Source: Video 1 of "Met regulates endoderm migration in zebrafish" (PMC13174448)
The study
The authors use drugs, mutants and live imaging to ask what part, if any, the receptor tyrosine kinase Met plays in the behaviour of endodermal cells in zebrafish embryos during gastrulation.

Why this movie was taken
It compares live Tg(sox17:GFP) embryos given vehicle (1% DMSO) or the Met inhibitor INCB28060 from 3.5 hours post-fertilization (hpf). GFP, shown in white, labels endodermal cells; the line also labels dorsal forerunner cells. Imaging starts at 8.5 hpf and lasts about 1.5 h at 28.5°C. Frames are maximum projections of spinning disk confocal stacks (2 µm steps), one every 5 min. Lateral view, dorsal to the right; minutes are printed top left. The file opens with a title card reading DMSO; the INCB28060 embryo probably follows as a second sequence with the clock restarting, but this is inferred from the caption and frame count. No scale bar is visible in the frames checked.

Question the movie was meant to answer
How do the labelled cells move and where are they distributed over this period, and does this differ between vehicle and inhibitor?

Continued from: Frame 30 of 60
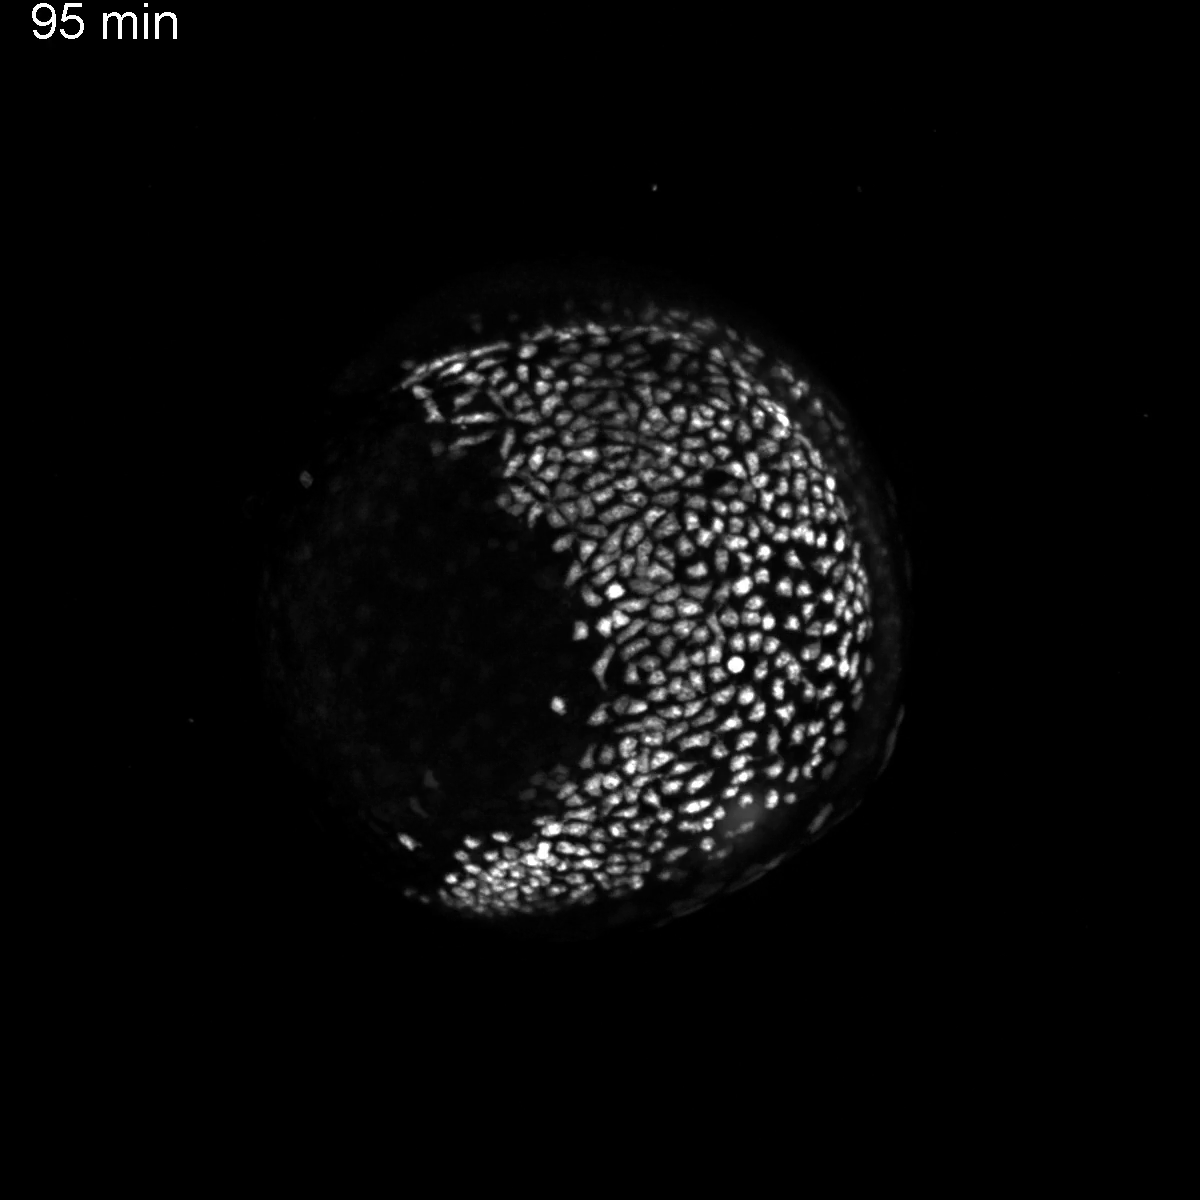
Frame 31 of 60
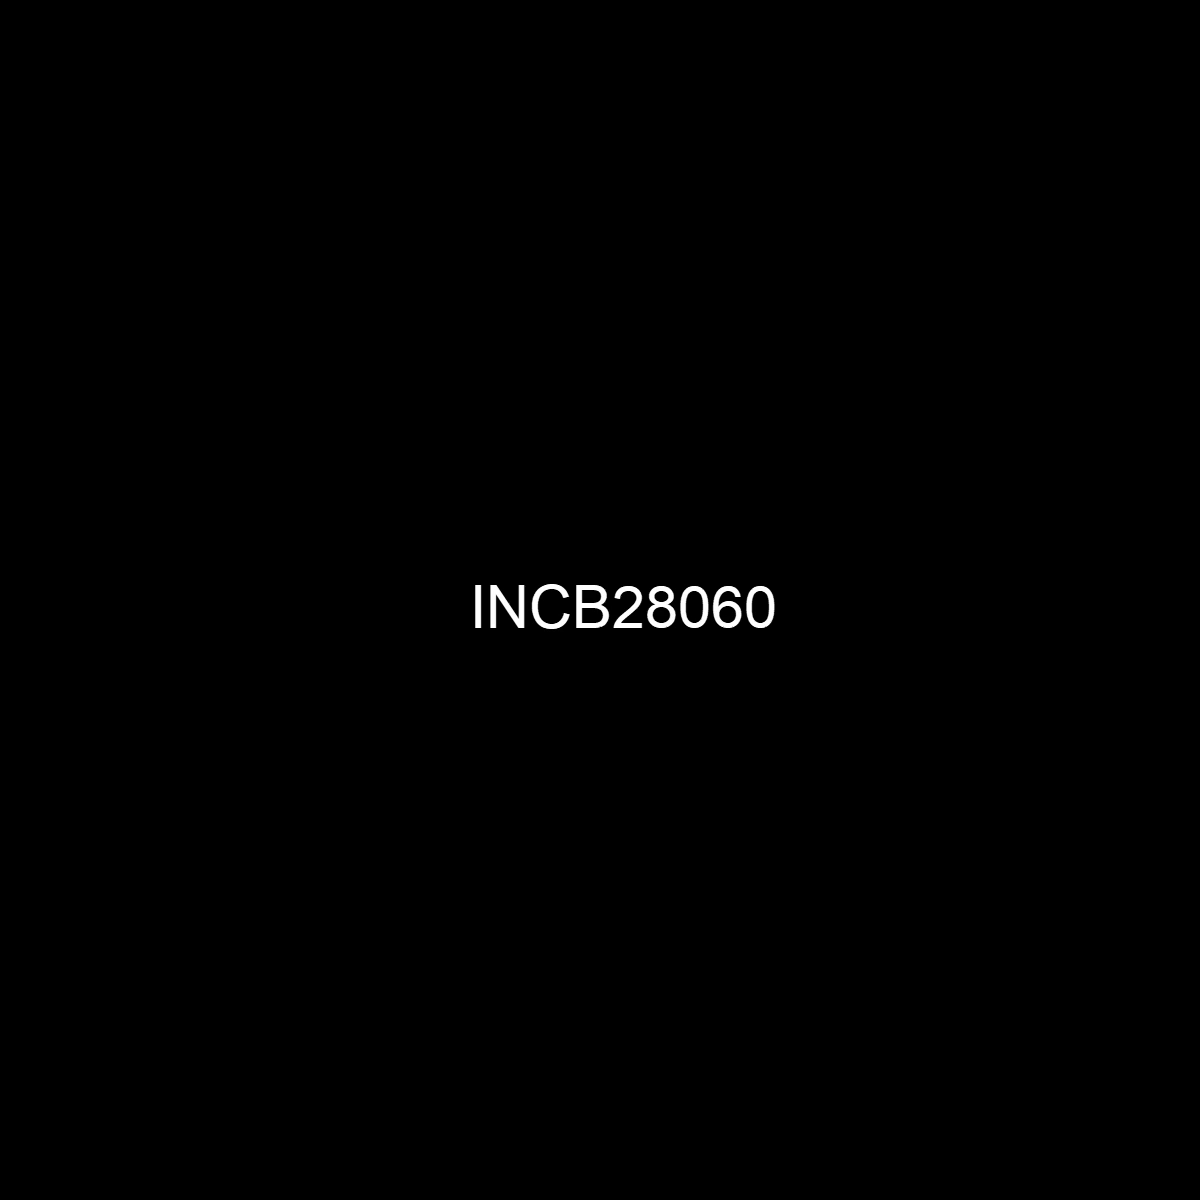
The vehicle record ends with its endoderm still converging, and this card confirms that the Met-inhibited embryo comes next. It shows no cells, so the disappearance of the labelled population is only a change of sequence.

INCB28060 blocks Met's kinase activity. In other cells, Met signals through Gab1, PI3K, Ras–MAPK and Rac to drive protrusion, motility and survival. By 8.5 hpf this embryo should have had five hours of exposure, so its starting pattern matters as much as its later movement. Fewer cells at the outset would suggest faulty specification, proliferation or survival, while cells held near the margin would suggest poor early dispersal. A normal start followed by slow or wandering ventral cells would point to convergence or guidance. Matching behaviour would suggest that Met kinase activity is dispensable here, if the drug is effective. With one embryo per condition, small differences could reflect stage or mounting angle.

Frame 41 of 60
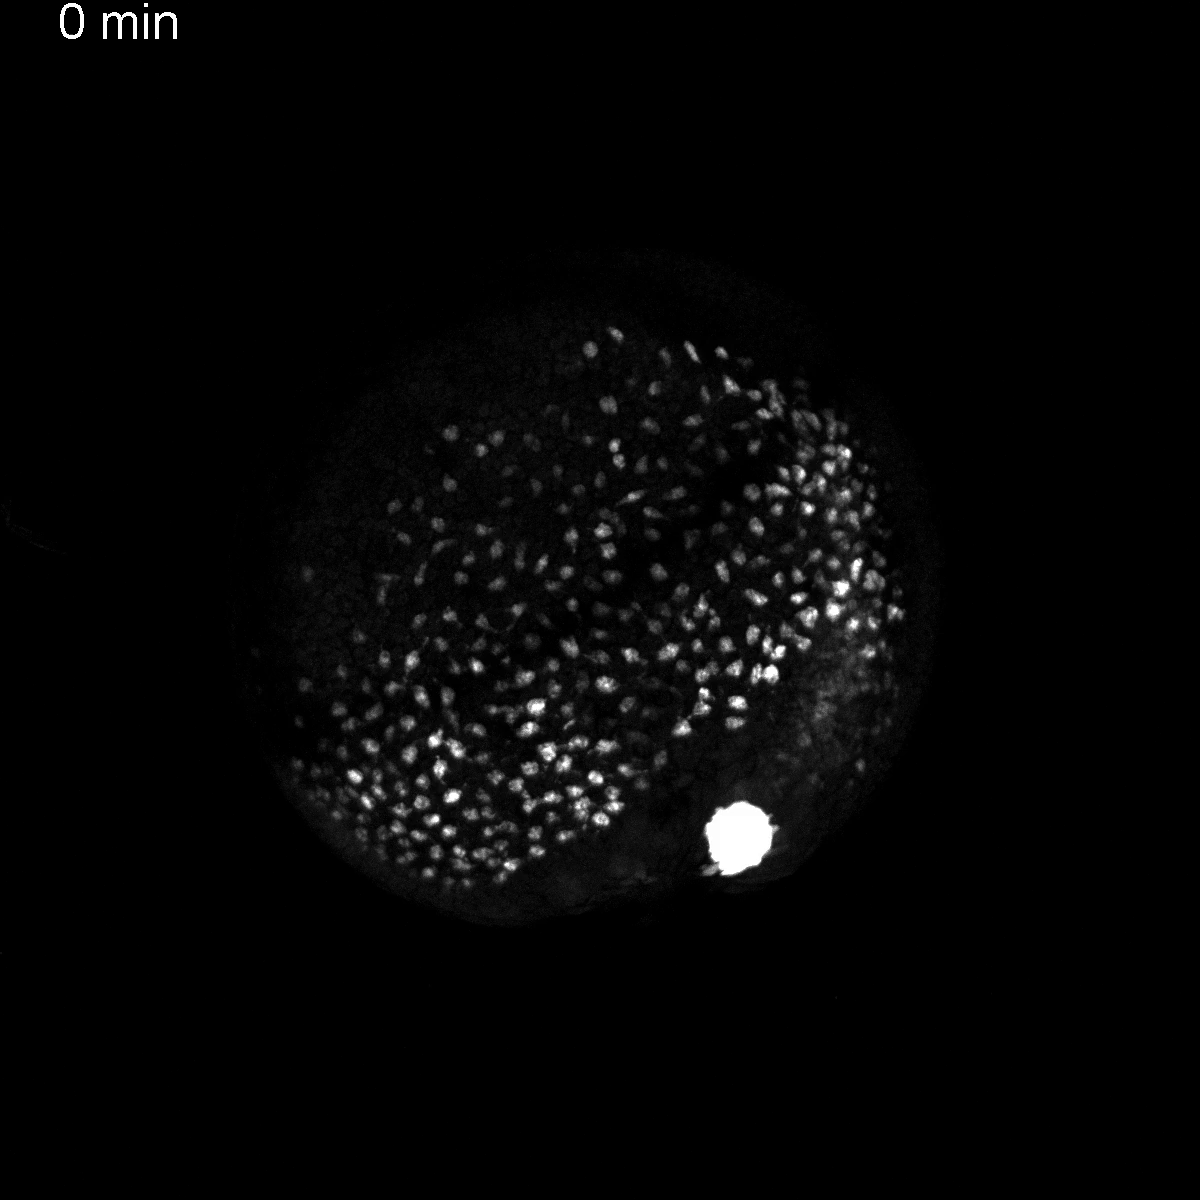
After five hours in the inhibitor, the embryo has still specified a large endodermal population and dispersed it: about 300 *sox17*:GFP cells can be counted on the visible side, against about 355 in the vehicle embryo, and they reach from the vegetal margin far toward the animal pole. Met kinase activity is therefore probably not needed for endoderm to form, survive or leave the margin, if the drug is effective. The lower count may only reflect dimmer GFP and a different view.

Most cells are separate and compact, with oval or angular outlines. Some are spindle-shaped or carry thin processes, so protrusion is not abolished. Cells crowd dorsolaterally and near the vegetal margin; the animal-ventral flank is sparse. The ventral edge lies farther ventrally than in the vehicle embryo mainly across the middle of the flank, and much less so right at the margin. That spread could mean delayed convergence or a younger stage. Mounting also contributes: a dimly labelled axial strip, probably notochord, faces the viewer, so the embryo is turned with its dorsal side closer, which shifts everything else ventrally in view.

The very bright cluster at the dorsal margin, edged with short projections, is probably the dorsal forerunner cells, apparently gathered normally.

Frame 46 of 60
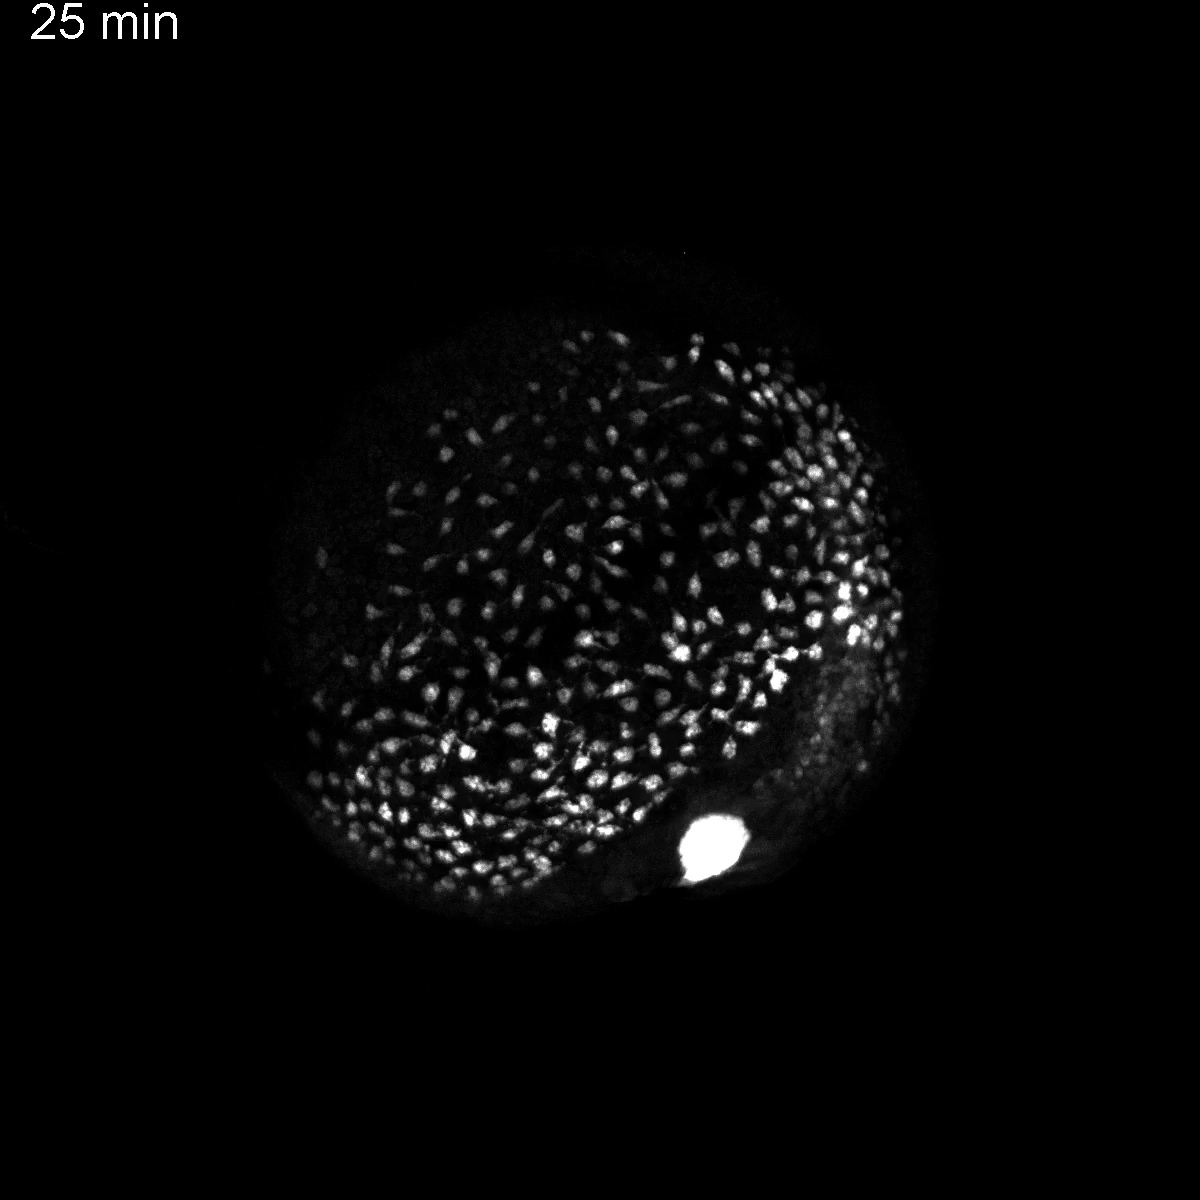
With Met kinase inhibited, the endoderm is nonetheless converging dorsally, but slowly. Over 25 min the ventral edge of the vegetal-half population shifts dorsally, yet vegetal-half flank cells drift dorsally only about half to two-thirds as fast as vehicle cells did from the same clock time. They are not less active: the length of their steps is similar, but more of it is spent wandering. Weaker guidance, a younger stage or the more dorsal view could each explain this.

Cells nearer the midline close the gap that separated the marginal crowd from the dorsolateral group, leaving a more continuous border along the dim axial strip, probably notochord. As in the vehicle embryo, the animal-ventral edge barely converges and the animal-most cells creep slightly outward, so regional differences persist.

Cells remain separate, and more are now elongated or tapered with thin processes. Near the margin many align roughly mediolaterally, consistent with active crawling, carriage by converging mesoderm, or both. A bright, rounded cell at the axial border is replaced by a tight pair by 20 min, probably a division.

The presumed forerunner cluster stays cohesive, moves vegetally and becomes teardrop-shaped, probably drawn along with the epibolizing margin.

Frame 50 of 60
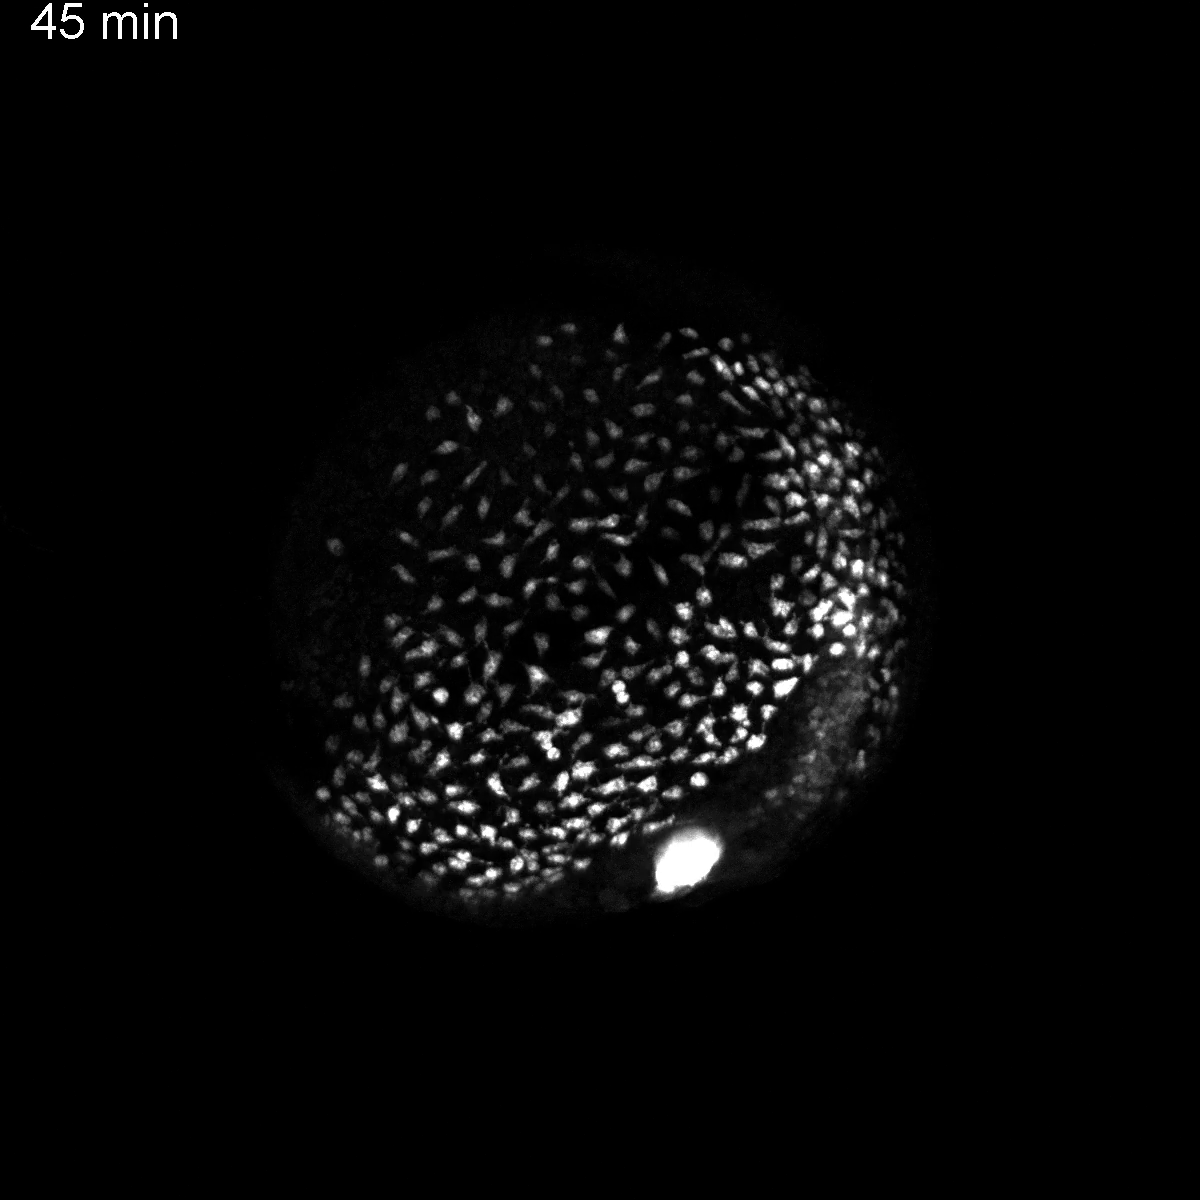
Dorsal convergence continues slowly with Met kinase inhibited. The ventral edge of the vegetal-half population shifts dorsally, but flank cells there still drift only slightly more than half as fast as vehicle cells at the same clock time. Tracked over the first 45 min, they travel as far as vehicle cells yet less straight: net displacement is about 0.7 of path length, against nearly 0.9. Cells are thus motile but less persistent, as if still partly in the earlier random walk; weaker guidance or a younger stage could explain this, and dimmer labelling adds some tracking error.

Marginal cells beside the axial strip move vegetally, as does the presumed forerunner cluster, so followers crowd behind them and the border tightens. More flank cells are spindle-shaped with thin processes, and many near the margin point obliquely toward the dorsal side. This suggests that polarized protrusion persists without Met kinase activity, although mesoderm flow could also carry and stretch the cells. The animal-ventral edge again moves little.

Proliferation also persists: one dorsolateral cell splits between 30 and 35 min, and two others, rounded and bright by 35–40 min, become pairs by 45 min.

The presumed forerunner cluster stays compact, travelling vegetally along the axial side faster than in the first 25 min. It is far brighter than the vehicle's deep, faint glow at this time, which could reflect viewing angle or stage rather than inhibition.

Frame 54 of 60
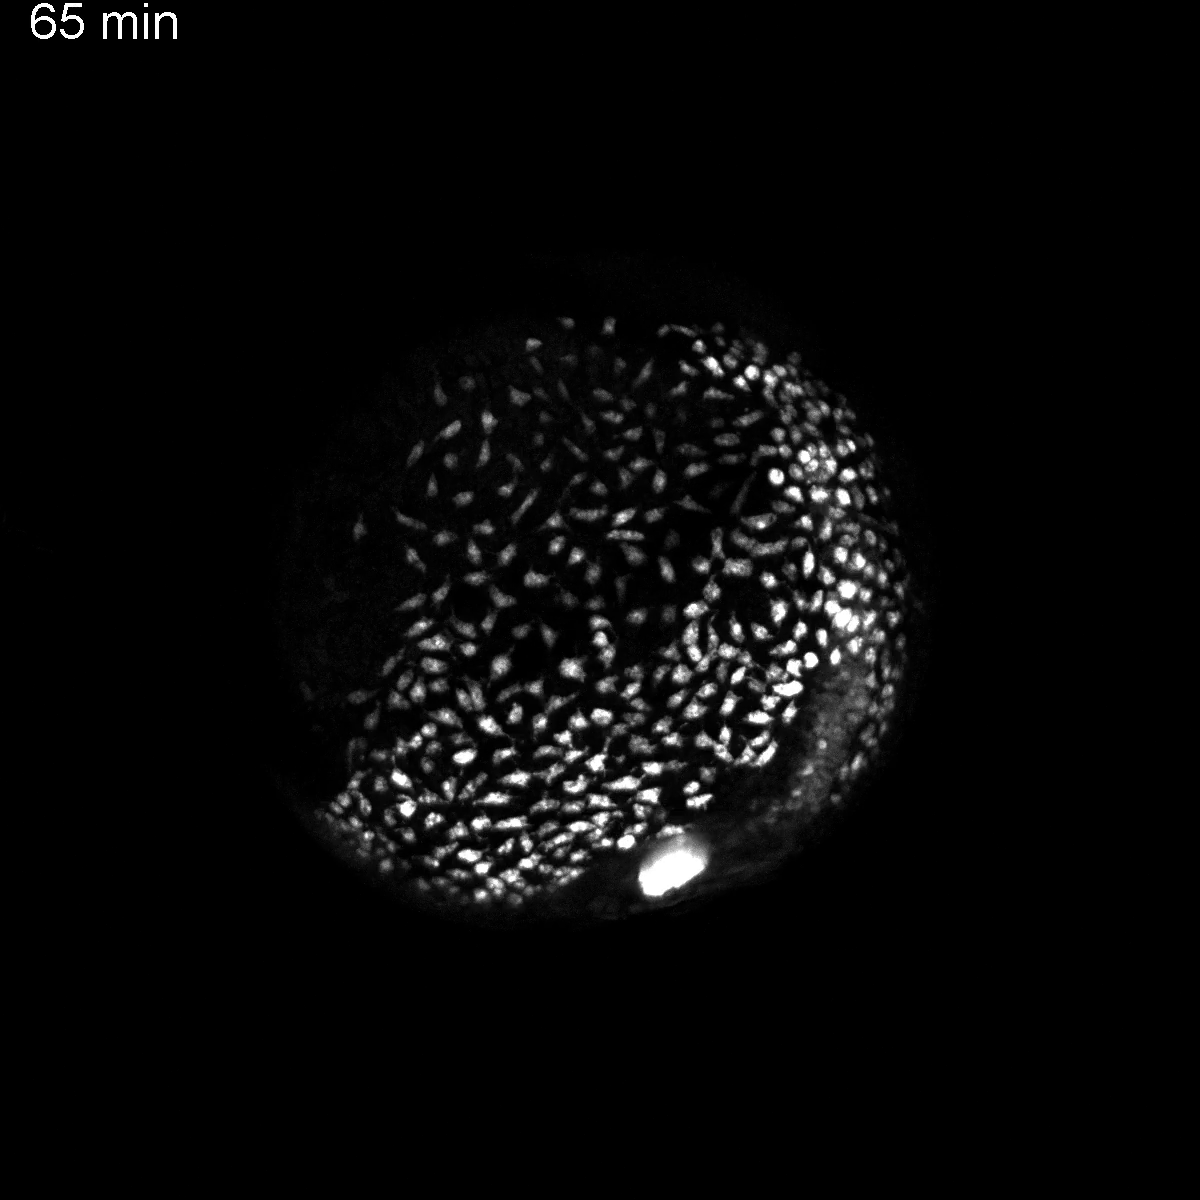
Met-inhibited endoderm now converges faster: at about 9.6 hpf dorsal drift in the vegetal-half flank is one and a half to two times that of the preceding 20 min, so the acceleration seen in the vehicle embryo also occurs here, about 20–30 min later. Cells keep a directed, elongated form. A lone ventral straggler, which can be followed throughout, shifts dorsally and slightly toward the animal pole, in smaller steps than isolated vehicle cells took at this time. The vegetal-half edge also retreats dorsally, leaving a similar indentation, while the ventral cells closest to the margin are carried slightly vegetally. Convergence with epiboly and axial extension would produce this split. Near the margin, cells pack into mediolaterally elongated rows but keep separate outlines and fine processes.

Cell division continues: a flank cell that is bright and rounded at 50–55 min becomes a pair by 60 min, then spreads and dims, and another near the forerunner cluster also splits by 60 min.

The presumed forerunner cluster moves vegetally more slowly; its bright core shrinks and its animal side blurs. It is probably sinking deeper as endoderm crowds up to it, as suggested for the vehicle, only later. That favours a stage or mounting difference over a drug effect, without proving it.

